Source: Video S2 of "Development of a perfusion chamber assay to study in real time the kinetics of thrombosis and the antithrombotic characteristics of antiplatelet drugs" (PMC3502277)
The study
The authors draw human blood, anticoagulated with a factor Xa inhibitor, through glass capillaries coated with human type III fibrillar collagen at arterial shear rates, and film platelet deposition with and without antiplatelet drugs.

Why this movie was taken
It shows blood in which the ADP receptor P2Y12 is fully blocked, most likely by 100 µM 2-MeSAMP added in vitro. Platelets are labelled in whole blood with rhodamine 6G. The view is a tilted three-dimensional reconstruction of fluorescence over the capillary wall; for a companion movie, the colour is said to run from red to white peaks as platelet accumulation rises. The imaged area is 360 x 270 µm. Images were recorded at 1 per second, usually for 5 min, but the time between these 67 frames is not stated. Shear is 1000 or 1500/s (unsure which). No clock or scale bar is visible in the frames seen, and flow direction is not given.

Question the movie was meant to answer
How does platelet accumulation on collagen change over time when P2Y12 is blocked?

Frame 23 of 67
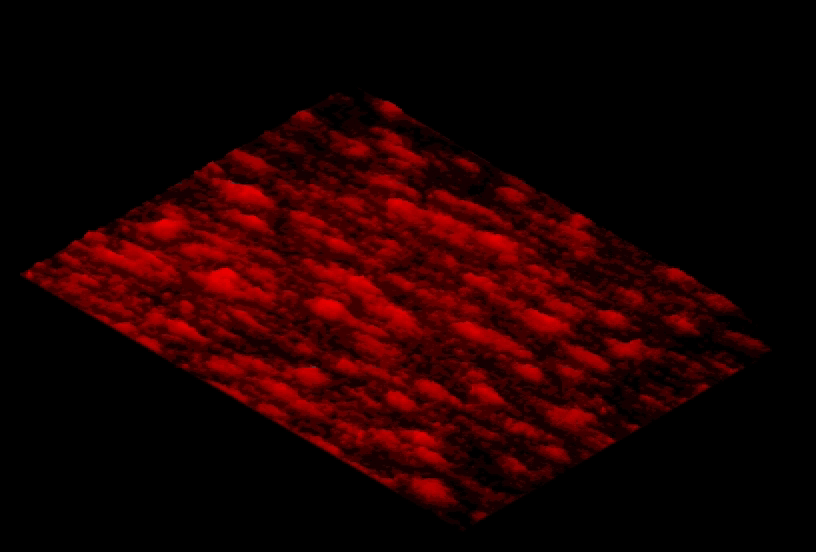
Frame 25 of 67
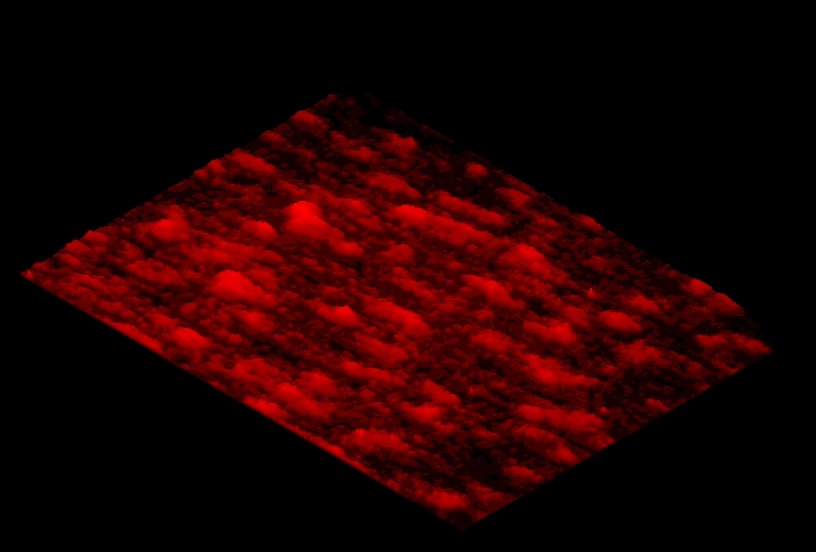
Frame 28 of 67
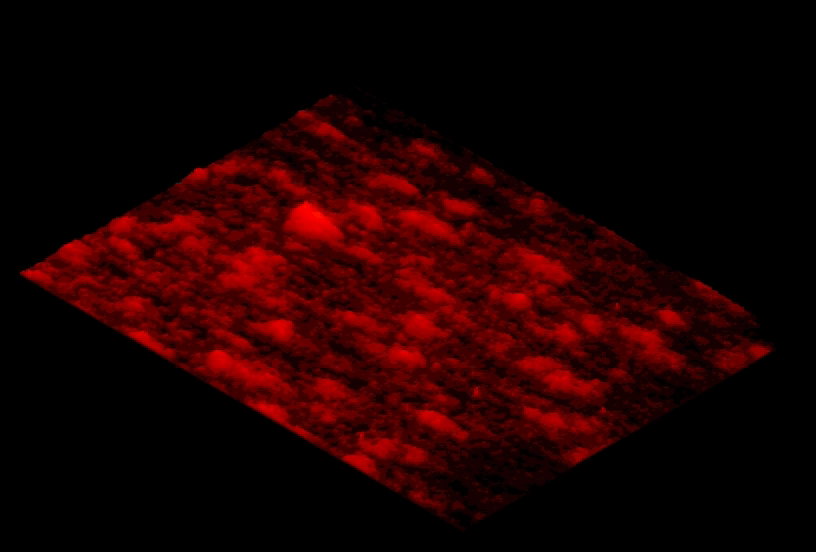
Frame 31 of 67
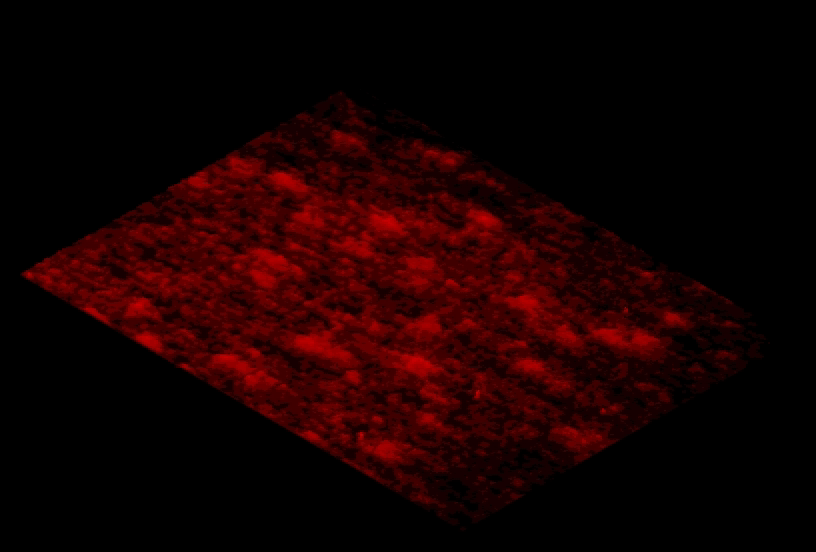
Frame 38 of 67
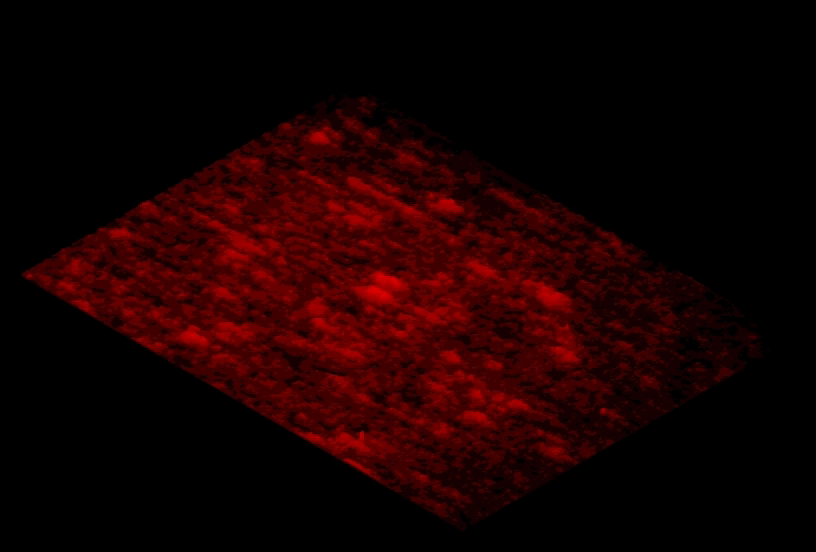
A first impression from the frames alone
Platelet aggregates move by stick-slip: they hold or creep, then jump a body length as a unit. Frames: a mound held at one site for several frames is replaced by a mound about 35-40 µm tailward around frame 25, which then stays almost fixed through frame 29. The rounded mound of frames 53-56 creeps only a few micrometres, then sits roughly 30 µm tailward at 57, still compact, before drawing out and dispersing. Known: shear drag is balanced by bonds of limited lifetime. Inference: alternating arrest and jump suggests many weak basal bonds failing together and re-forming downstream, so the aggregate can re-anchor on adherent platelets or collagen. A smooth slide or a simple embolus would not give this. Losing P2Y12 may change how re-anchoring works as well as how much platelet mass is held. Unknown frame spacing limits the claim.

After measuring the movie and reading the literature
Drug-weakened platelet clumps slide downstream at uneven speed
In two movies of drug-treated blood, platelet clumps on collagen slid downstream at uneven speed, while most clumps in one movie of untreated blood stayed put; a general hold-jump-hold rhythm was not supported.

What could not be tested comes first: the bonds under a mound, motion between frames, and whether P2Y12 block itself is the cause. There is one movie per condition, with no clock.

The reader proposed that mounds hold, jump a body length and hold again. I flattened the tilted view and tracked mounds along the streak axis. Movement is real: 64 of 75 tracks lasting eight frames moved more than 5 µm downstream and none upstream, with links allowed equally both ways. In 60 of 63 longer movers the old site dimmed, so most are not mounds merely growing at one edge. The aspirin plus low-dose 2-MeSAMP movie repeats it in 53 of 78; untreated blood shows it in 12 of 62. At matched brightness the counts are 29 of 34, 22 of 25 and 6 of 42. Lost signal also reappears 8-32 µm downstream in the same step, far above chance.

Only one of the two named examples fits the description. The frame 53-57 mound holds at 99-101 µm for four frames, sits at 129 µm in the next with similar mass, then breaks up. The frame 21-29 mound crosses through a spread intermediate, gains half its mass, then creeps 12 µm. Its crossing shares a frame step with unusually many long moves, so uneven sampling may contribute.

As a general rule stick-slip is not supported. Jumps of 8-30 µm lie between two small steps in 24 of 98 cases, against 47% in shuffled tracks; in the second drug movie 11 of 43 against 65%. Synthetic stick-slip scores 100%. The main result survives dropping the odd frame step and changing the gate. But the test does not settle long jumps: at 20-45 µm the count is 9 of 18, equal to chance, and such links are hard to separate from false ones. Single mounds may therefore stop and restart.

I favour shear pushing weakly held mounds along the wall at uneven speed until many are lost. Near-wall flow would remove a free clump within a frame interval, so continued or renewed wall contact is inferred. Replacement by another mound remains possible for any one long jump, and donor or shear differences could explain the contrast with untreated blood.

The paper states cyclic formation and embolization. All five main figures were viewed and show intensity or snapshots, not mound motion. The nearest paper I opened counts more emboli under P2Y12 block. What is left is a tracked sliding phase, a modest extension. The original 1 Hz recordings, with more donors, would decide it.

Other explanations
1. Stick-slip by collective bond failure and re-anchoring as the general mode (about 10%; about 35% for some individual mounds). For: mound 2; 16 tracks with two holds either side of a >=12 µm step, against 4 upstream-gated and 0 frame-shuffled. Against: 24/98 and 11/43 below shuffle, no second step mode, mound 1. Mechanism not visible.
2. Replacement: old mound embolises, another lands or grows (about 30% for any one jump >20 µm; about 5% for the population shift). For: mound 1 gains mass 1.5x; long links are barely distinguishable from false links. Against: one-sided loss-gain coupling, 60/63 sites cleared.
3. Uneven frame sampling or a collective disturbance (about 20% for mound 1). For: at 23->24, 20% of links are >=12 µm, several hold-jump events share that step and frame correlation dips to 0.937. Against: median step there is 3 µm; later frames behave the same; mound 2 is at 56->57.
4. Drift, display tilt or tracker bias (about 3%). Against: unmoved neighbours, symmetric gate, untreated 47/62 within 5 µm.
5. Difference from untreated due to donor, shear or larger stable deposits and not P2Y12 itself (about 20%); cannot be excluded with these files. Brightness matching reduces only the deposit-size part.

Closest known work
Nearest: PMC2853564 (opened at passages): blocking or lacking P2Y12 gives smaller thrombi and more embolization from collagen/plaque at >500/s, counted from real-time videos. Same: P2Y12-dependent instability under flow. Left as new: tracked movement of whole mounds along the wall before loss.
PMC3502277 (source, opened): embolization and intensity, no tracking.
PMC10275038 (opened at passages): bond-rupture simulation in which pieces peel, lodge in a stenosis and are pushed on; arrest is geometric.
PMC9604507 (opened at passages): review of reversible αIIbβ3 activation and disaggregation; candidate mechanism.
PMC8745592 (opened at passages): Syk inhibition and thrombus shell breakdown.
PMC4503960 (abstract only): single platelets translocating on VWF.
Ten searches showed no tracked whole-aggregate sliding or stick-slip; limited to open titles and abstracts.

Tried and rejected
Template matching gave median 0-1 µm, lower than the mound tracks, because small templates tend to lock on fixed render grain; its >30 µm tail equals the upstream tail (24 against 25). Block PIV returned no output. A check's sensitivity run crashed at its last main setting (20-45 µm, symmetric gate: no eligible steps); S4 was rerun in a check. Acceleration before loss: none in main, slight mean rise in S4 with flat median, not claimed. The first downstream-biased gate gave 3.35 µm/frame and 93% of tracks moving; the symmetric gate gives 2.7 µm/frame and 85%, which is what I now use. Wider symmetric gates add some upstream tracks (main 5 of 89, S4 7 of 81), a measure of mis-linking.

